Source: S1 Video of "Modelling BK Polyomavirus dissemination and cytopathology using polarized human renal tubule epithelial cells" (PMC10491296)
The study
The authors grow primary human renal proximal tubule epithelial cells (RPTECs) on collagen-coated permeable culture inserts (1.0 µm pores) until they form a polarized layer, infect them with BKPyV, and study how the virus enters and leaves the cells and what infection does to the cell layer.

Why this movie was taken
It follows plasma membrane integrity of individual cells during infection. One panel shows polarized RPTECs infected from the apical side at MOI 1; a separate movie shows mock-infected cells. Grey is a transmitted-light view of the layer. Green is CellTox, a dye in the medium that cannot cross an intact plasma membrane and stains the nuclei of permeabilized cells. Live imaging at 37°C, 5x objective with 2x tube lens, one image every 30 min from 5 to 120 hours post-infection (hpi, printed at top left); 231 frames. Scale bar 50 µm.

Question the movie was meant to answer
Does the plasma membrane integrity or the appearance of individual cells in the layer change over the course of infection, and if so when and how?

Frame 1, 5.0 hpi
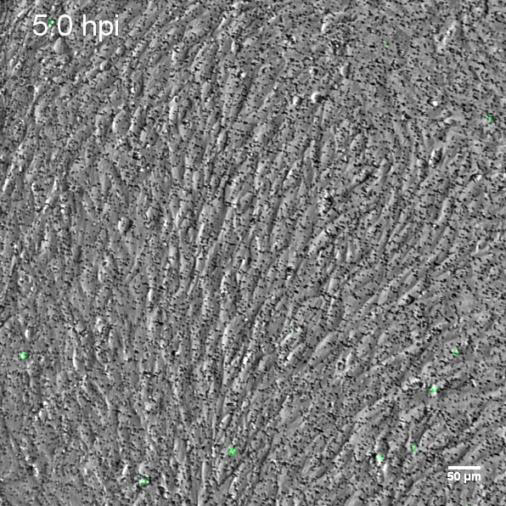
Primary proximal tubule cells form a confluent sheet on the insert, and nearly all of them still have an intact plasma membrane. In the kidney this epithelium reabsorbs solutes from the filtrate, with tight junctions separating its apical surface from its basolateral surface. Here the cells lie tightly packed, many of them elongated and aligned in sweeping streams with no gap in the layer; the dark specks across everything are probably the filter's pores rather than cell granules.

BKPyV was given from the apical side. It is a non-enveloped virus, known from other work to bind gangliosides, enter by endocytosis and travel through the ER to the nucleus, where early genes, genome replication and capsid assembly follow over one to three days. At 5 hpi, virions are probably still in transit, and nothing here marks which cells are infected.

CellTox reports when a membrane fails, by reaching nuclear DNA. Only about ten small, scattered nuclei or remnants are stained, too early for a lytic viral cycle, so these are probably background deaths or debris from culture and handling. The experiment now asks whether late infection permeabilizes individual cells, and whether they change shape or detach first. At MOI 1, infection may not be synchronous.

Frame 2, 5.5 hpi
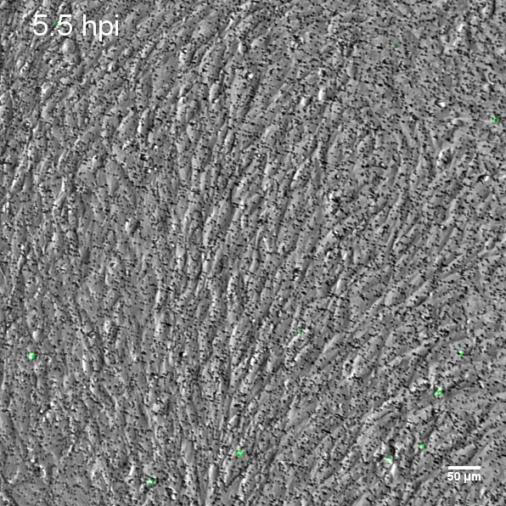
The epithelium stays confluent, and nearly all its cells keep CellTox out over this half hour. The same scattered stained nuclei or remnants persist beside the same neighbours; their shared displacement with the surrounding layer is mainly movement of the insert or stage, not cell migration.

One small spot among the elongated cells near the middle of the layer is slightly more stained, having been barely detectable at 5.0 hpi. A single cell's membrane may be starting to leak there, but the signal is faint enough that debris or a focus change could explain it.

With infection this young, known BKPyV kinetics make progeny-driven lysis very unlikely, so any new leak is probably background death. The cells' elongated, aligned arrangement is unchanged, so infection shows no visible effect on the layer yet.

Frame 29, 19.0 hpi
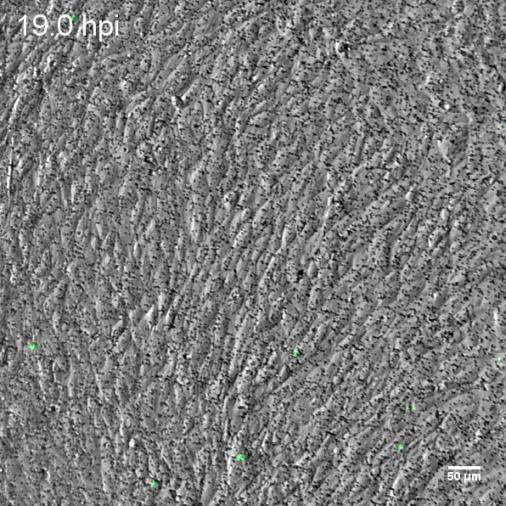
The epithelium stays confluent and almost wholly impermeable to CellTox through the first 19 hours, while its cells keep shifting past one another. The dark specks hold their places as individual cell outlines change above them, supporting the reading that they are filter pores and that the cells themselves move. Some stained remnants have also shifted a few tens of micrometres relative to others, probably carried by neighbours, yet the streaming alignment survives and no gap opens.

The faint spot near the middle is distinctly stained from 6.0 hpi and persists, favouring a genuinely leaky cell or remnant over a focus artefact. At the lower right the old remnants thin out: one fades away by about 16 hpi, probably through DNA breakdown, another slides some 55 µm from 7.0 hpi and leaves the imaged field by 16, and a rough patch of debris-like material disappears. The stained spots therefore fall from nine to about six, so clearance or washing away of old corpses outpaces new leaks.

In other BKPyV work, this period covers arrival in the nucleus and the onset of early gene expression, before most progeny assemble; in RPTECs at 24 hpi viral transcripts are still mainly early ones (PMC11657676). Entry and early infection therefore cause no widespread membrane failure here.

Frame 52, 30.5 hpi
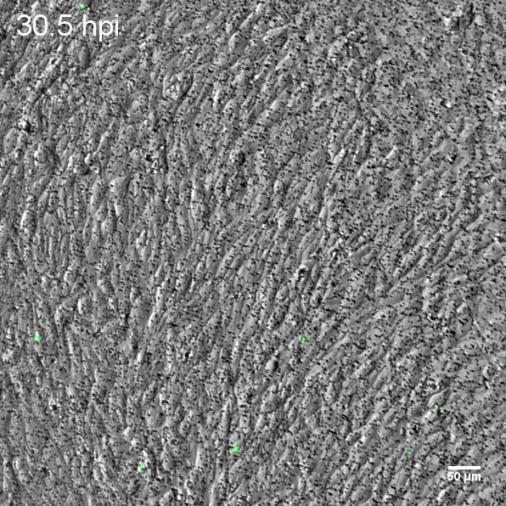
The epithelium remodels without becoming leakier: its cells keep sliding past one another, and no new cell clearly takes up CellTox. The stained remnants shift in different directions, some toward and some away from the same neighbours, which fits passive transport by moving cells. The leaky spot near the middle stays about as stained as before, while one toward the lower right dims and a fainter one nearby is lost, probably as their DNA degrades or is shed.

A few cells do change shape. Rough, raised patches emerge in the upper left part of the layer around 26 hpi and another near the upper right edge a few hours earlier, all unstained. One cell curves around its neighbour for several hours, then loses that shape. These could be crowding, rounding or attached debris, and without a viral marker infection cannot be blamed.

In other RPTEC work, early transcripts dominate at 24 hpi and late ones by 48 hpi (PMC11657676), so genome replication and the late switch probably begin around this time. If that is happening here, it proceeds behind intact membranes.

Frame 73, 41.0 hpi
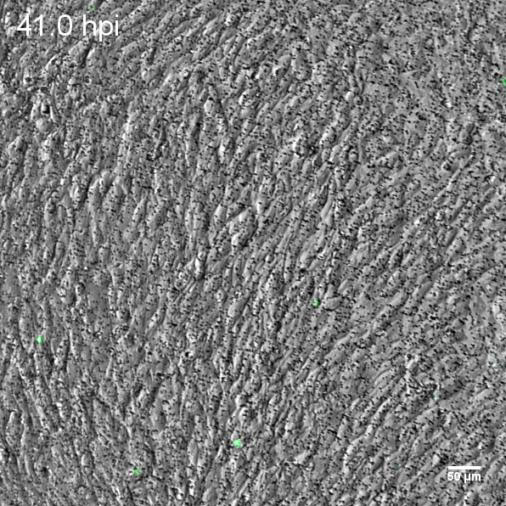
The epithelium keeps its barrier to CellTox while its cells continue to move, and no cell within the layer becomes newly permeable. The old remnants persist, but the faint ones toward the lower right are lost. A brighter spot at the right edge by 39 hpi could be a new leak or a remnant carried into view.

Cell movement is uneven. The spot near the middle travels roughly 45 µm between about 32 and 36 hpi, then nearly stops, while the other persistent remnants shift much less. This suggests local bursts of cell rearrangement, with the remnant probably carried along.

Of the rough, unstained patches in the upper left, one loses its outline by about 36 hpi and another smooths out by 41 hpi, while a third near the left edge persists. Transient rounding or shed debris therefore fits better than progressive lysis. A new arched group of cells nearby also shows continued remodelling.

Known kinetics put late protein synthesis and capsid assembly in this window; if under way here, they have not yet visibly breached host membranes.

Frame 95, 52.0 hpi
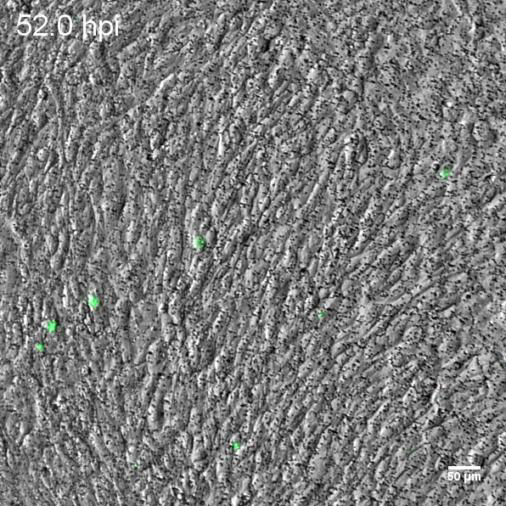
The epithelium now begins losing individual cells to membrane failure. After more than a day with no clear new leak, four nuclei take up CellTox in about nine hours. One beside the persistent left-hand remnant stains faintly at 43.0 hpi and strongly half an hour later, a neighbour roughly 80 µm away is bright at 45.5, one nearer the middle stains at 49.0, and one on the right at 52.0. The first three stay stained, so these breaches are lasting. The new nuclei look larger than the fading old remnants, as expected for freshly permeabilized cells.

The first two sites show no raised outline in the preceding hours; the second lies under a broad, flat, smooth area. The 49.0 cell likewise has no distinct rounded outline at 48.5, and gains one only with its stain. Membranes can therefore fail without clear prior rounding. Other rough, rounded bodies appear without staining, so shape change need not mean immediate rupture.

In RPTECs, lytic release of progeny has been estimated at about two days after infection (PMC11657676), so asynchronous late-stage lysis is plausible. The number of stained nuclei in the uninfected (mock) layer does not rise over the same hours, but four unmarked deaths cannot prove the cause. The layer remains closed around the dying cells, which are still few.

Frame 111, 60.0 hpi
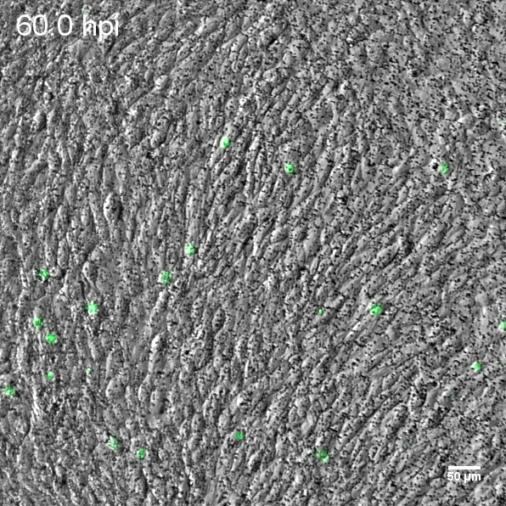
Membrane failure accelerates but remains a single-cell event in a closed layer. About twelve more nuclei take up CellTox in eight hours, against four in the previous nine: one by 53.5 hpi, three more by 54.5, and the rest through 60.0. The right-hand nucleus first stained at 52.0 stays stained, so that breach is also lasting. One arrival at the right edge could have been carried into view.

One cell left of the middle shows the order of events. It stands rounded and raised but unstained from about 57.0 through 58.5 hpi, then stains at 59.0 as its relief flattens. Here shape change precedes rupture by about two hours, perhaps through loss of attachment or swelling.

The deaths are scattered rather than spreading from one focus, which fits asynchronous completion of first-round infections better than plaque-like spread. The uninfected (mock) layer over the same hours keeps about twenty stained nuclei, mostly old ones, so this rise is tied to the infected layer. Late BKPyV lysis is now more plausible, but CellTox cannot separate it from late apoptosis. Neighbours probably spread to seal each site, since no gaps open.

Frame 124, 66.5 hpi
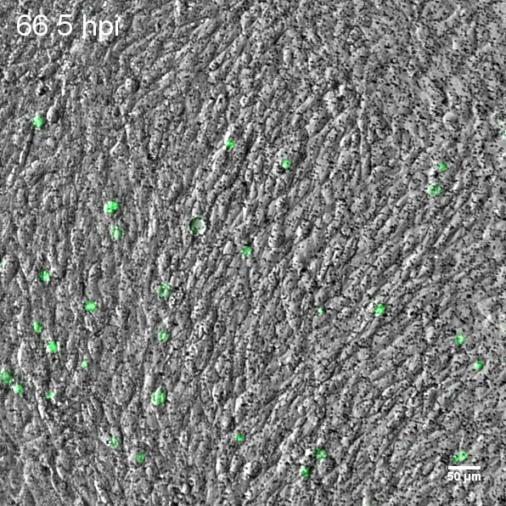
The infected layer keeps losing cells to scattered membrane failure, at a similar or slightly higher pace: about eleven more nuclei admit CellTox in 6.5 hours, with no gap opening. Most earlier ones stay stained, so dead cells accumulate faster than they are cleared.

Two cells left of the middle support rounding before rupture. One is raised and unstained at 60.0 hpi, then stained at 60.5 with a large nuclear signal, at first roughly 30 µm wide, that later becomes smaller. Another stands raised, compact and unstained from about 62 to 65.5, then stains at 66.0. Probably each loses attachment before its membrane fails.

A nearby cell, one of the first to leak and stained since 49.0, starts to balloon at about 61.5 and becomes a translucent sphere roughly 25 µm wide, while its stain spreads and weakens. Its shading is the reverse of that of raised cells, which fits watery contents less dense than the surrounding cytoplasm. Swelling can therefore begin some twelve hours after permeabilization, perhaps as a blister of damaged membrane takes up water. Coming so late, it is a change in a corpse and says little about whether the cell died by lysis or apoptosis.

The timing still suits asynchronous late BKPyV infection, but no viral marker identifies these cells.

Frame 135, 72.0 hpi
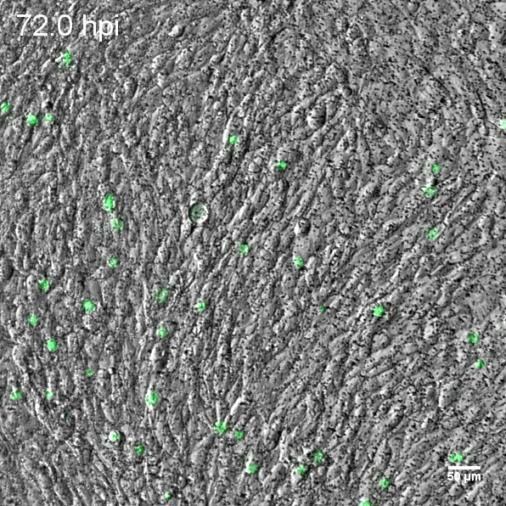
The infected layer keeps losing single cells to membrane failure, now perhaps slightly faster: about twelve more nuclei admit CellTox in 5.5 hours, two of them at the edges, where cells could have been carried in. The breaches are staggered, as expected if cells reach late infection at different times. Nearly all earlier stained nuclei remain, though some dim.

Rounding again precedes rupture. The raised, unstained cell beside the stained nucleus in the upper left at 66.5 hpi takes up CellTox by 68.5. Once a membrane fails, dye entry is quick: a cell left of the middle is faint at 67.5 and distinct an hour later.

The translucent sphere persists and widens to about 30 µm while staying weakly stained, consistent with continued water uptake by a damaged cell. Two other large, rounded bodies, near and above the middle, are unstained at 72.0, and are candidates for swelling before rupture.

No gap opens, so survivors probably still seal the dying sites. BKPyV lysis remains the favoured but unproven cause.

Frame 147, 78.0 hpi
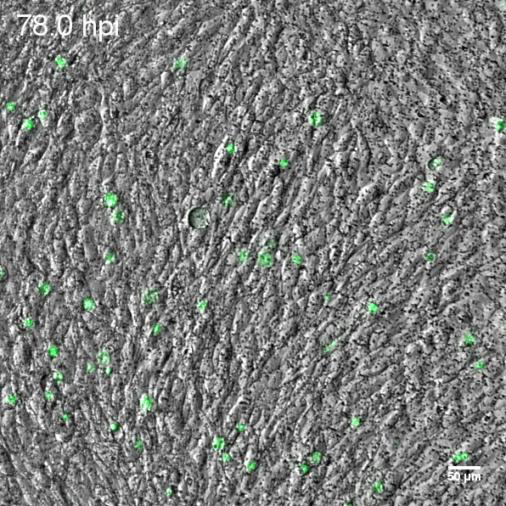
The infected layer keeps losing single cells to membrane failure at about the same pace: roughly fourteen more nuclei admit CellTox in six hours, one at the left edge where it could have drifted in. The tally rises because most earlier stained nuclei persist.

The two swollen candidates from 72.0 hpi differ in timing. The one above the middle stays raised and unstained through 76.0, flattens at 76.5 and stains strongly by 77.0, so its rounding preceded rupture by at least four hours. The other stays raised and unstained through 77.5, and by 78.0 its relief has collapsed with no stain there yet. Either it is detaching or its membrane is about to fail; in the first cell the collapse of relief came half an hour before the dye.

Ballooning after rupture recurs: an already stained cell on the right forms a rounded, translucent outline by 77.0 while its stain weakens, as the widening sphere did. Probably ions and water enter while DNA disperses or degrades.

Several new breaches lie near earlier ones, around the middle and lower left. Across the whole layer, though, new breaches are about as far from existing corpses as random sites would be, so local spread is not needed to explain them. The layer still shows no gap.

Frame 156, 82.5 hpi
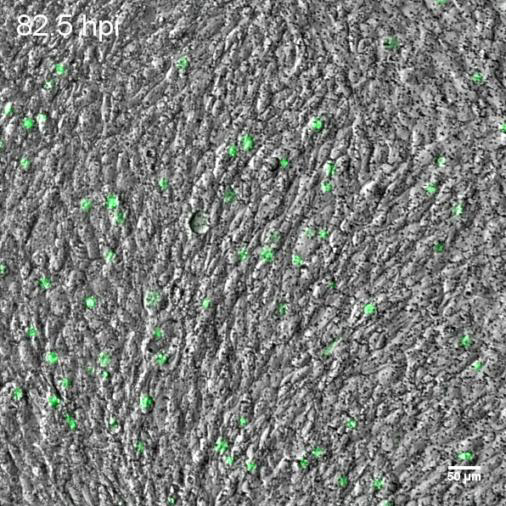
The infected layer now loses cells to membrane failure faster, while still closing around them: about seventeen more nuclei admit CellTox in 4.5 hours, three of them at edges where cells could have drifted in. One is the swollen body near the middle whose relief collapsed at 78.0 hpi: a stained nucleus appears at its site at 78.5, so it too rounded up for hours before leaking. Several appear beside stained neighbours above and right of the middle, but others arise in the nearly unstained upper right by 82.0–82.5. Asynchronous first-round infections could still explain this; second-round infection would probably need longer.

Single cells repeat earlier steps. One at lower left first stains at 81.0 with a broad nucleus that is more compact an hour later, probably as chromatin condenses after rupture. Another, already stained at 78.0, gains a rounded, translucent outline by about 81–82, a third case of swelling after permeabilization. The ballooned cell on the right loses its clear outline by 82.5 but keeps stain, so such blisters may collapse, whereas the largest sphere persists.

A raised cell right of the middle remains unstained, a candidate for rupture. BKPyV lysis remains probable, not proven.

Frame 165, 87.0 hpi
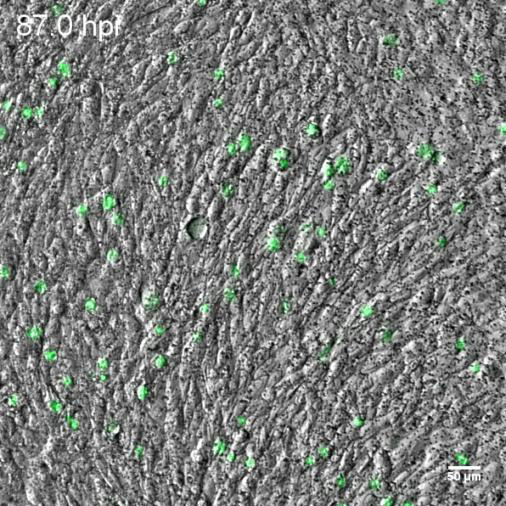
The infected layer continues to lose single cells to membrane failure, at a similar or slightly lower pace: about ten more nuclei admit CellTox in 4.5 hours, plus about four at edges where cells could have drifted in. One right of the middle stains by 83.0 hpi, and two in the sparsely affected upper middle stain by 87.0.

The order of events is again visible. A dark, raised cell above and right of the middle stains at 84.0. In the upper middle a new nucleus stains at 84.5 beside an older one, while a dark, rounded body next to them lasts until about 86.0 and is then lost. The candidate right of the middle does not leak: it stays raised and unstained through 87.0. Instead a smaller neighbour about 30 µm away, raised from about 85.0, stains at 87.0. Rounding can therefore last for hours in one cell while the cell beside it ruptures sooner.

Some breaches lie beside older stained cells, but others arise alone, so staggered infection still fits without requiring spread. The largest sphere persists and survivors leave no gap. The uninfected (mock) layer still holds only about twenty stained nuclei, so the losses go with infection; that they are BKPyV lysis remains probable.

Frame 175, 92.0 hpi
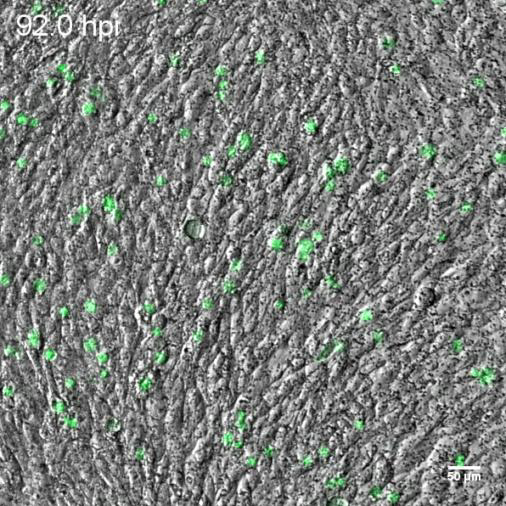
The infected layer keeps losing single cells to membrane failure without opening a gap: about fifteen more nuclei admit CellTox in five hours, plus about three at edges where cells could have drifted in. That is a similar or slightly higher pace, now including the previously sparse upper left and upper middle.

Rounding again comes first. A raised cell left of the middle is unstained at 89.5 and 90.5 hpi, then stains by 91.0 as its relief is lost, so the breach takes half an hour or less. A dark, rounded body in the upper left at 88.5 gives way to stained nuclei by 89.5. Another rounded body, right of the middle, remains unstained at 92.0.

Corpses change too: a ballooned cell at lower left loses its translucent outline but keeps a compact stain, supporting blister collapse, while the largest sphere persists. Nearby, long ridged cells become prominent between stained neighbours, probably stretching to cover dying sites. BKPyV lysis remains likely but unproven.

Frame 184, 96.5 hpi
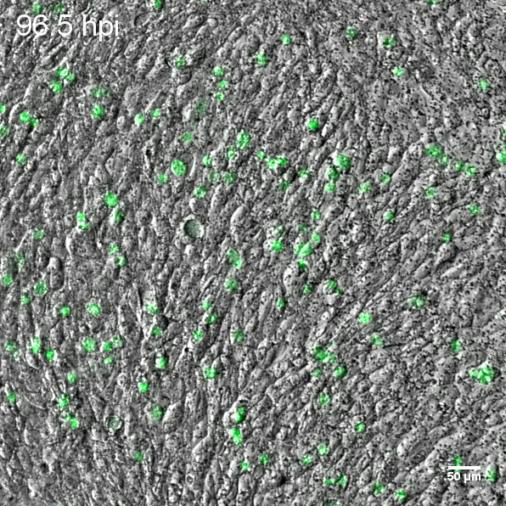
The infected layer now loses cells to membrane failure faster: roughly 25 more nuclei admit CellTox in 4.5 hours, excluding doubtful edge arrivals, against about fifteen in the previous five. Breaches reach most regions, so more cells are probably completing late infection together. Several form local groups, including a short row on the upper right by 96.0 hpi, but overall new breaches lie no nearer to existing corpses than chance would put them, so local spread need not be invoked.

The rounded candidate right of the middle loses its clear outline and stains by 93.0. The raised cell above it, unstained since 82.5, finally stains at 95.0 as its relief is lost; its membrane held for more than twelve hours after rounding. A smaller round body left of the middle stays unstained through 94.0, then stains by 95.0.

One newly stained nucleus in the upper left-centre, absent at 95.0 and bright by 96.0, is about 25 µm wide. BKPyV is known to enlarge nuclei in tubule cells, so this supports late infection, though swelling at rupture could contribute.

The largest sphere persists, and survivors still leave no gap. BKPyV lysis gains weight but remains unproven.

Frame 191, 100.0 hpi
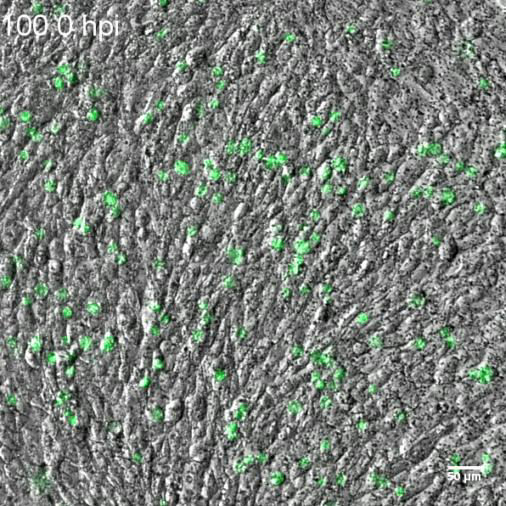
The infected layer loses cells to membrane failure clearly faster: roughly 35 more nuclei admit CellTox in 3.5 hours, excluding doubtful edge arrivals, against 25 in the previous 4.5. They are again scattered, some beside older corpses and others alone. About two days separate RPTEC infection from lytic release in other work (PMC11657676), and the first breaches here came at 43–52 hpi, so second-round infections could now start to add to late first-round ones; nothing here tells the two apart.

The largest sphere finally ends. It stays ballooned and weakly stained through 99.0 hpi, then its outline is gone by 99.5, leaving a small, compact stained spot at its site. Probably the overstretched blister burst or came off abruptly after more than a day, exposing or leaving behind a shrunken nucleus. Neighbours already cover the site, with no gap.

Rounding again precedes rupture: a raised body below the central stained group at 96.5 loses its relief by 97.0 as stain appears there. An elongated raised cell near the middle stays unstained, so shape change alone still does not predict when a membrane fails. At lower left, a broad, hazy signal emerges by 98.0, possibly dispersing DNA or a corpse above the focal plane. BKPyV lysis remains probable, not proven.

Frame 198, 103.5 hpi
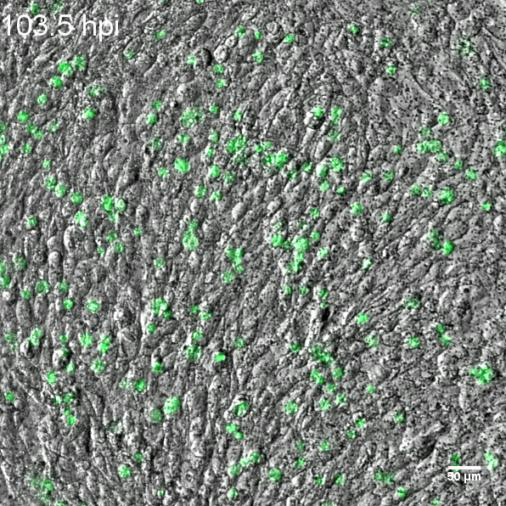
The infected layer is losing cells to membrane failure slightly faster. Roughly 40 more nuclei admit CellTox in 3.5 hours, against about 35 before, in both the crowded left and the sparser upper right.

Two raised cells show rounding before rupture. One at lower left stays unstained through 101.0 hpi, then has a bright nucleus roughly 25 µm wide by 101.5. Another, left of the middle, becomes a prominent oval by 102.0, is still unstained at 103.0, and fills with a broad stained signal as its relief is lost by 103.5. The breach itself therefore takes half an hour or less. These broad nuclei fit known BKPyV nuclear enlargement, though swelling at rupture could contribute. On the right, stain replaces the dark, rounded body.

In the upper middle, a dark, rounded outline appears around stained nuclear material by 103.5, perhaps another swelling corpse. The elongated raised cell near the middle still excludes dye. No gap opens, so survivors probably still seal dying sites. BKPyV lysis remains probable, not proven.

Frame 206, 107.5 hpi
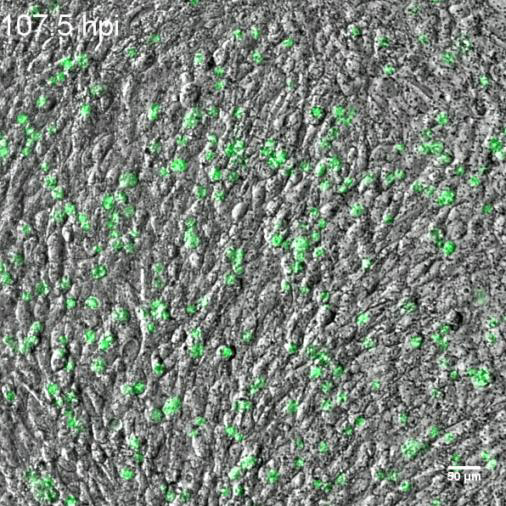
The infected layer keeps losing cells to membrane failure at a similar pace: roughly 40 more nuclei admit CellTox in four hours, scattered across most regions, with edge arrivals doubtful.

Three raised cells again exclude dye until late. At lower right, an irregular ridge contracts into a large, rounded, unstained body by 105.5 hpi, still intact at 106.5, then fills with a broad signal about 35 µm wide by 107.0. Nearby, a raised cell beside a bright group stays unstained through 107.0 and turns faintly stained at 107.5 as its relief is lost. On the left, a dark, rounded body breaches in the same half hour. Probably detachment and swelling precede these ruptures.

Another dark body on the right becomes compact and shifts about 25 µm, still unstained, perhaps loosening from the layer. The hazy lower-left signal becomes broad and granular, possibly several corpses clustering. The elongated raised cell near the middle still excludes dye.

No gap opens, so survivors probably still seal dying sites. BKPyV lysis remains probable, not proven.

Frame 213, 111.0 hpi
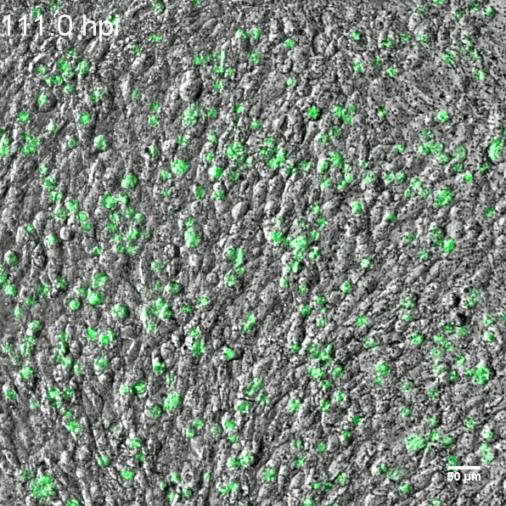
The infected layer loses cells to membrane failure faster again: roughly 60 more nuclei admit CellTox in 3.5 hours, edge arrivals aside, against about 40 in the previous four. A lasting broad signal appears right of centre, absent at 109.0 hpi and strong by 110.0. A dark, raised cell below centre likewise gives way to stain by 110.0, again with rounding first.

Other cells change shape without leaking. A rounded body in the upper left-centre enlarges to about 35 µm, yet excludes dye at 111.0; swelling this large can therefore precede rupture, probably as its ion and volume control fails. On the right, a second dark, unstained body appears beside the first by 110.5, perhaps another detaching cell. The elongated cell near the middle remains impermeable.

The hazy, granular lower-left signal becomes more compact, suggesting that corpses aggregate or settle. No gap opens, so survivors probably still cover dying sites. Asynchronous BKPyV lysis remains probable, now perhaps with second-round infections adding to it, while the uninfected layer stays near twenty stained nuclei.

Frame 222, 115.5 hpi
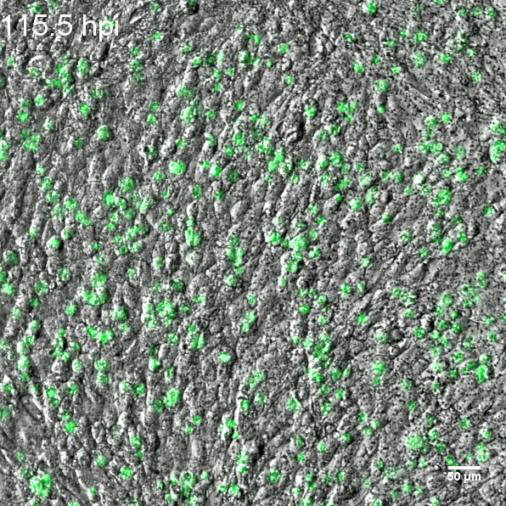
The infected layer keeps losing scattered cells to membrane failure at a high pace: roughly 60 more nuclei admit CellTox in 4.5 hours, edge arrivals aside, similar to or slightly slower than the previous interval. Many join earlier groups on the right and left, while others arise alone.

The swollen body in the upper left-centre still excludes dye at 114.0 and 115.0 hpi; by 115.5 its outline is gone and stain appears there. Its membrane therefore held for more than four hours after swelling to about 35 µm, then failed within half an hour. A smaller rounded cell on the left, unstained through 113.0, stains by 113.5.

The two dark bodies on the right are gone by 115.0, with stained nuclei nearby; they may have ruptured or detached. In the upper left, a translucent blister forms by 114.0 over weak stain, another likely post-rupture swelling. The elongated cell near the middle still excludes dye.

No clear gap opens, so survivors probably still cover dying sites. BKPyV lysis remains probable, not proven.

